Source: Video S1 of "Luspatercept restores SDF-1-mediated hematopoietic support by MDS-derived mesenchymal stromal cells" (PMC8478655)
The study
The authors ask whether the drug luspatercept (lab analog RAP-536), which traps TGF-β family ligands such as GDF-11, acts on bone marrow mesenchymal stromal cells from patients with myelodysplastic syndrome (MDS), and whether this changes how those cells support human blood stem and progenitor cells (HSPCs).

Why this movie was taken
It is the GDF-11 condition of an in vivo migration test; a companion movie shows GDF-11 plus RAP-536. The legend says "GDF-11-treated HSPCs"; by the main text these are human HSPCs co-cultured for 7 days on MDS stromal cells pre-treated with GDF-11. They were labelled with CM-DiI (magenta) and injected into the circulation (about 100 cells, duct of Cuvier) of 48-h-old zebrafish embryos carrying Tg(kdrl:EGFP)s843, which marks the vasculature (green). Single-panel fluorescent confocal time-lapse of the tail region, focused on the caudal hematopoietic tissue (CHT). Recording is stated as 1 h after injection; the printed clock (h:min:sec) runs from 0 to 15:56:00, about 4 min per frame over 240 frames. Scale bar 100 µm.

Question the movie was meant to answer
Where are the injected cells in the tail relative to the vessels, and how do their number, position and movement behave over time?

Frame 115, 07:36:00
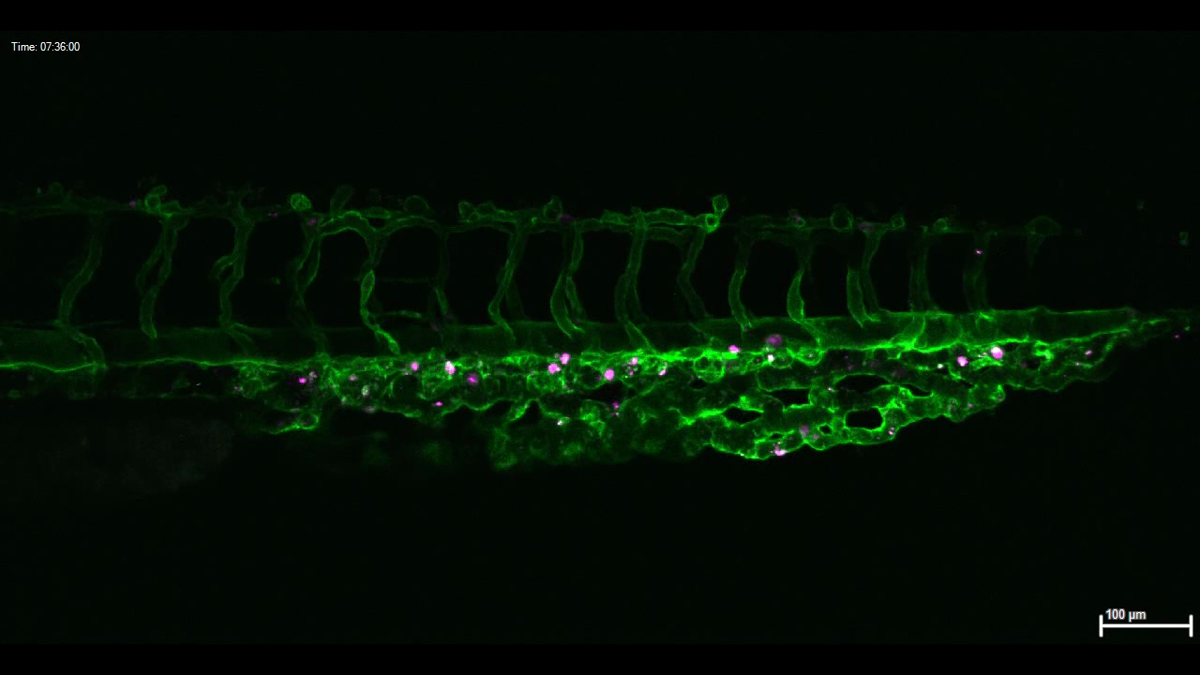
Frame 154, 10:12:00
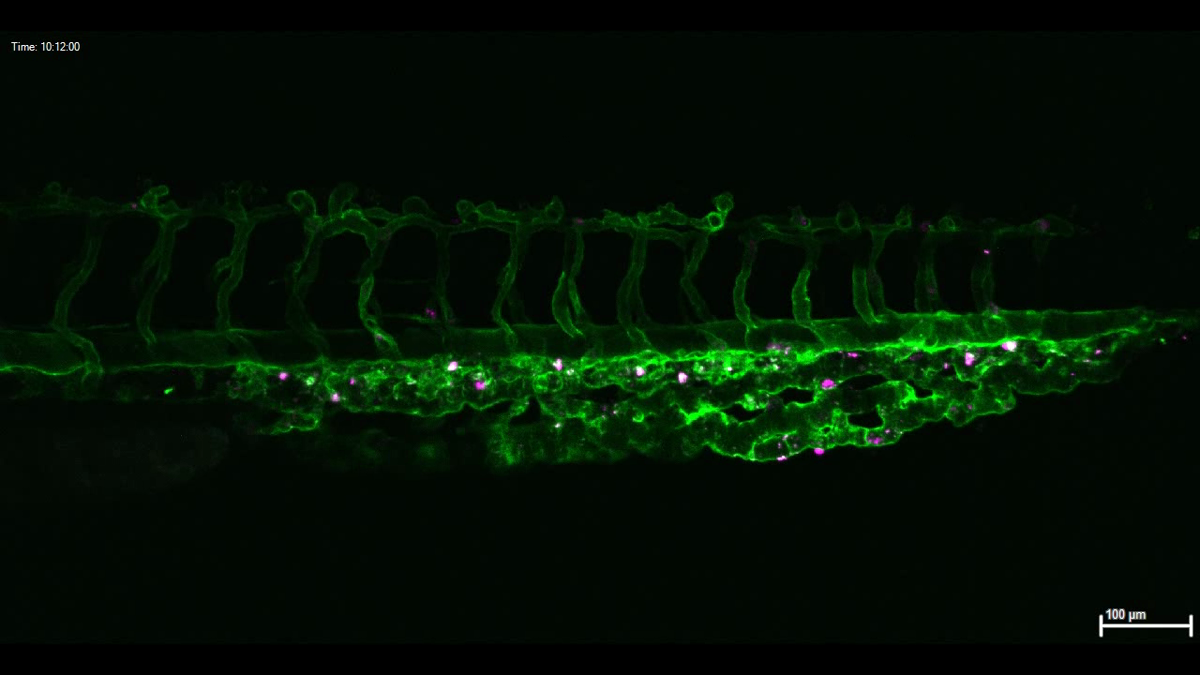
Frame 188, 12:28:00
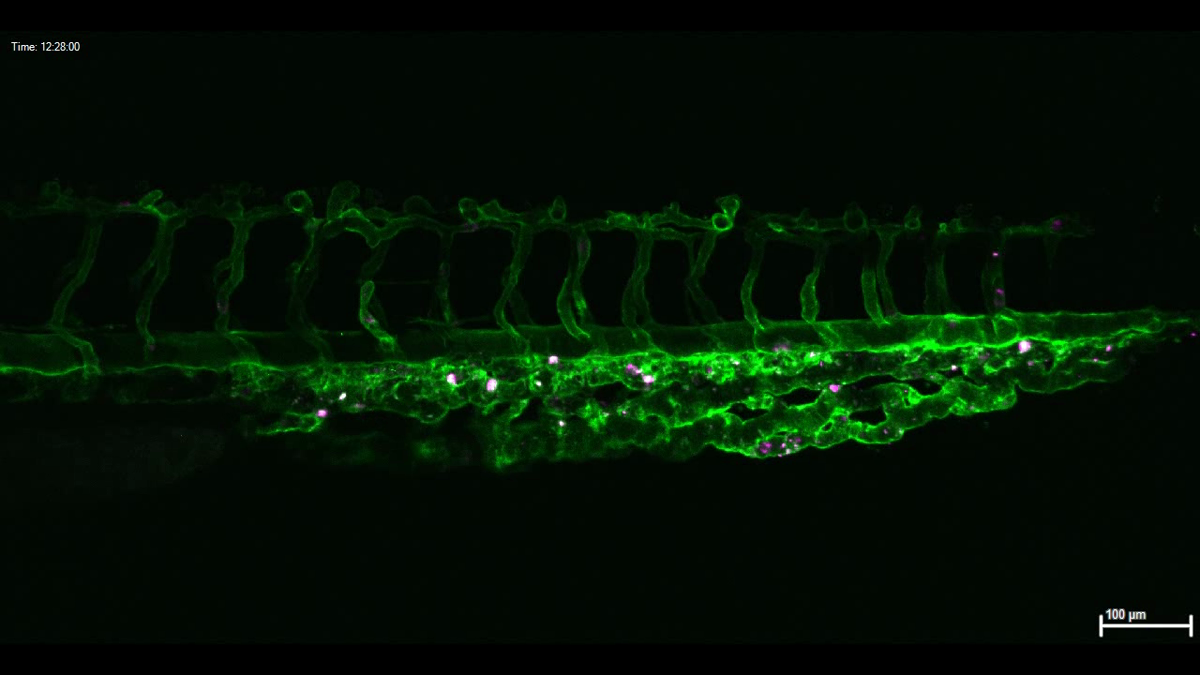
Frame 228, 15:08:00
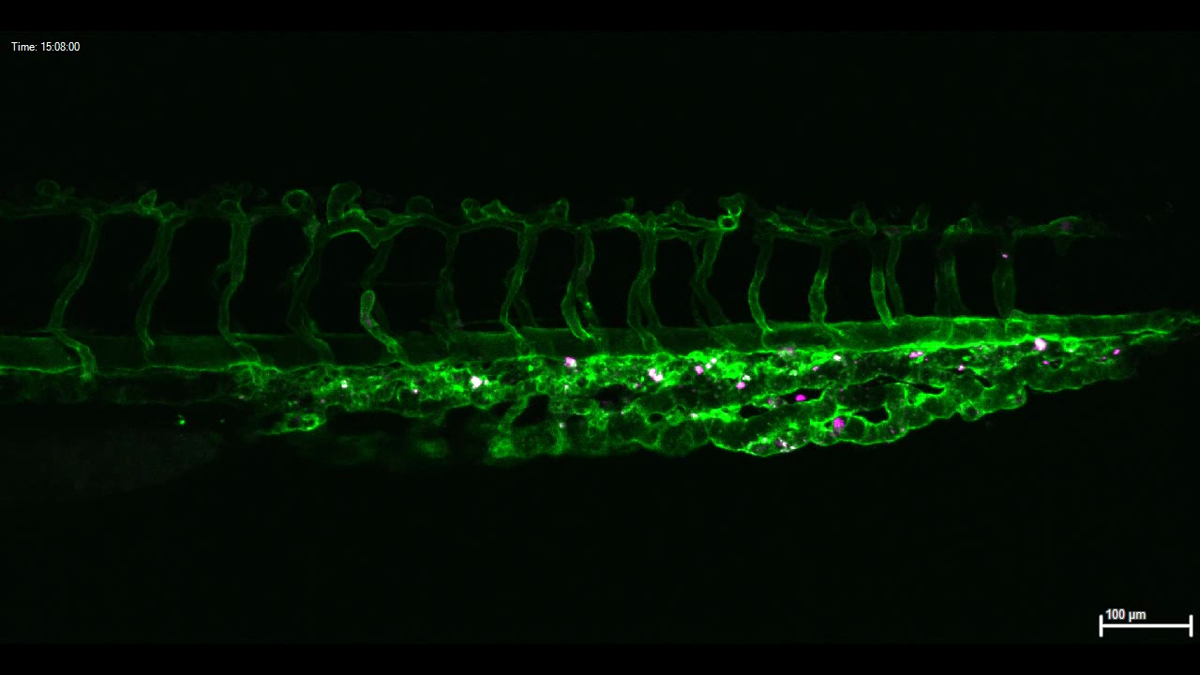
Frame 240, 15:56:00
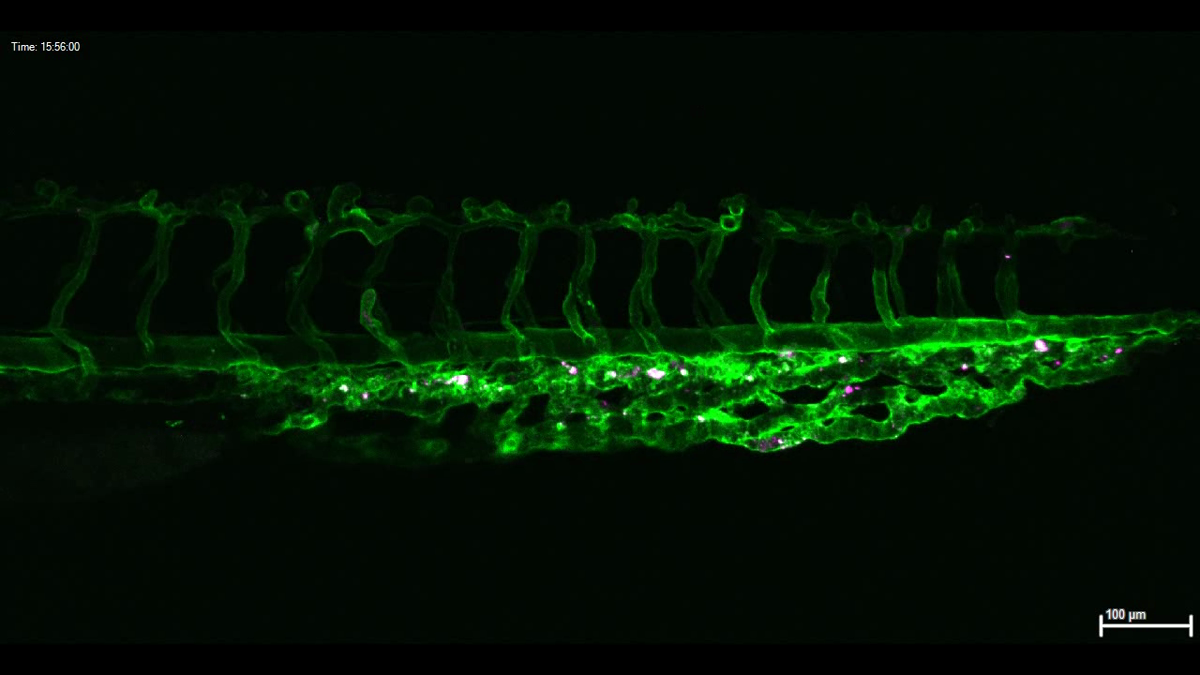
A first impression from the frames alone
One labelled body patrols the same venous circuit repeatedly. Frames: a compact CM-DiI body works along a gap from about frame 169, reaches the mid-plexus at frame 188, then moves between roof and gap several times (30-50 µm trips, up to about 3 µm/min, roughly hourly). It stays compact and strongly labelled while resident bodies turn granular. Knowledge: tissue macrophages patrol and reverse, and HSPCs can also crawl. Inference: either a label-bearing macrophage with a home range or a motile human cell searching perivascular pockets. The return to the same sites is the unusual part. Contact with a resident body could hide a swap.

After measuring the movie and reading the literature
One labelled cell shuttles in the tail plexus
In one fish, one dye-labelled cell of unknown origin crawled back and forth between the roof of a tail vessel and a neighbouring tissue gap for about 3.5 hours, and its returns to the same places are no more than random crawling in a small space would give.

The central tests of identity could not be run: there is no macrophage reporter, human marker, z-stack or faster sampling. What follows is one cell in one fish.

The movement is real. A compact, strongly CM-DiI-labelled body about 10-11 µm across is found in all 81 frames from 160 to 240. It rests at the edge of one avascular gap until frame 183, climbs a septum, then spends the last 3.5 h within about 57 x 49 µm. It turns dorsally four times (frames 195, 206, 222, 236), three times beside a resident labelled body under the aorta, and has two bouts, six frames in all, where the site is vessel-free over time. Drift is tiny and no frames repeat. Flow does not explain travel both ways across a vessel and into a vessel-free gap. The mover and resident keep different colours through contacts, so a swap is unlikely, though 4-min sampling cannot exclude it.

The claim of repeated patrol of the same circuit does not hold. The early gap is not the later gap, and two of the four later low points lie outside it. A random walk built from the cell's own steps and confined to the same area gives four or more dorsal turns in 88-90% of runs. Turning-point clustering was p=0.03 in a box but 0.07-0.15 in the track's own hull, and the apparent hourly spacing depends on the peak threshold. Confined wandering is supported; memory or rhythm is not.

Cause is inferred. Mobile speed is 141 µm/h, within the range of resting zebrafish macrophages, 114 in the CHT and 156 in the periphery. Fish macrophages engulf human CD34+ cells, touch HSPCs repeatedly, and DiI can pass to host tissue. I favour a dye-bearing macrophage at about 60%. A living human progenitor, about 35%, is credible: the label stays compact, and a backtrace runs unbroken, though ambiguous and with a dim stage, to frame 97. The Methods' 10-min interval conflicts with the 4-min clock and would reduce the speed to 57 µm/h, weakening the macrophage match.

Video S2 could not be tested: crowding prevents secure tracks and the linker failed its positive control. The parts of the source paper I read, Fig. 3, Figs S1 and S3, and the supplementary Methods and legends do not describe this behaviour. Nearest known work is CHT macrophage wandering; little beyond one unlabelled-lineage track is new.

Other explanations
1. Living human HSPC crawling in and out of perivascular space, about 35%. For: compact, uniform, stable dye, right size, unbroken backtrace to frame 97. Against: many backtrace frames held 2-3 candidates within 16 px, a second body merges at frames 138-144, and the dim stage permits handover to a phagocyte.
2. Different bodies brought by flow, or an identity swap at contact, about 5%. For: contacts at frames 205-207, 221, 236, a white body 5.5 µm away at frame 231, and 9 frames with another bright body within 15 µm. Against: the resident is still there after each contact and stays whiter, the mover stays magenta; no frame lacks the body; it enters a vessel-free area.
3. Memory of sites or an hourly rhythm, against confined random motion (a question of behaviour, separate from identity). Confined random walk resampled from the cell's own steps: at least 4 dorsal turns in 88-90% of runs at 8 µm prominence; autocorrelation as strong in 24%; interval regularity p=0.07-0.16 at 8-12 µm. Dorsal-turn clustering p=0.03 in a box, but 0.07-0.15 when confined to the track's own hull; low-turn clustering p=0.17-0.38. Not supported. Confinement relative to a free walk is p=0.017.
4. Drift, splice or display artefact: no sign of it.

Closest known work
Nearest: PMC6413720 (opened, passages): CHT macrophages wander at 114 µm/h in unwounded 72-hpf larvae. Same tissue, stage and speed range; differs in using a macrophage reporter, with no graft.
PMC9524573 (opened, passages): CHT macrophages contact, groom or engulf endogenous HSPCs, some repeatedly, taking up fluorescent material. Same repeated contacts; differs in lineage reporters.
PMC11063059 (opened, passages): fish macrophages phagocytose injected human CD34+ cells. Same graft type; clearance, not tracks.
PMC7411039 (opened, passages; source lab's method): CM-DiI/kdrl:EGFP xenografts, extravasation, a host cell interacting about 6 h with a tumour cell before enclosing it.
PMC10353338 (opened, passages): DiI overestimates xenografts, likely by transfer to host tissue and retention in dead cells.
PMC8333421 (opened, passages): 'patrolling' human HSPCs means circulating ones, tested in mice; unrelated.
Left as new: only one track of one label-bearing body of unknown origin going in and out of a perivascular gap. 'Usher' macrophages of the CHT (Li et al. 2018) are recalled from memory; two searches did not return the paper.

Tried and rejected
Site memory and periodicity: not beyond confined random walks, and the one nominal p=0.03 is lost with hull confinement. Label handover between resident and mover: the resident's summed label was 9444 (2 frames before frame 195), then 8449, 10042, 10746, 11712 (n 6, 10, 10, 2 frames) while the mover was about flat; depth or green change could cause this, so no transfer is claimed. First automatic track jumped to the resident after frame 207; replaced by positions chosen by hand from the listed detections, so identity there is my judgement. First S2 run failed on the scale bar, rerun in a check. In S1, 1 of 30 automatic tracks exceeded a median of 4 µm/frame and it was not the mover; the mover's fragment (frames 166-204) ranked second. S2 linking rejected as a negative control. Speed depends on sampling: 141 µm/h at 4 min, 122 at 8 min.

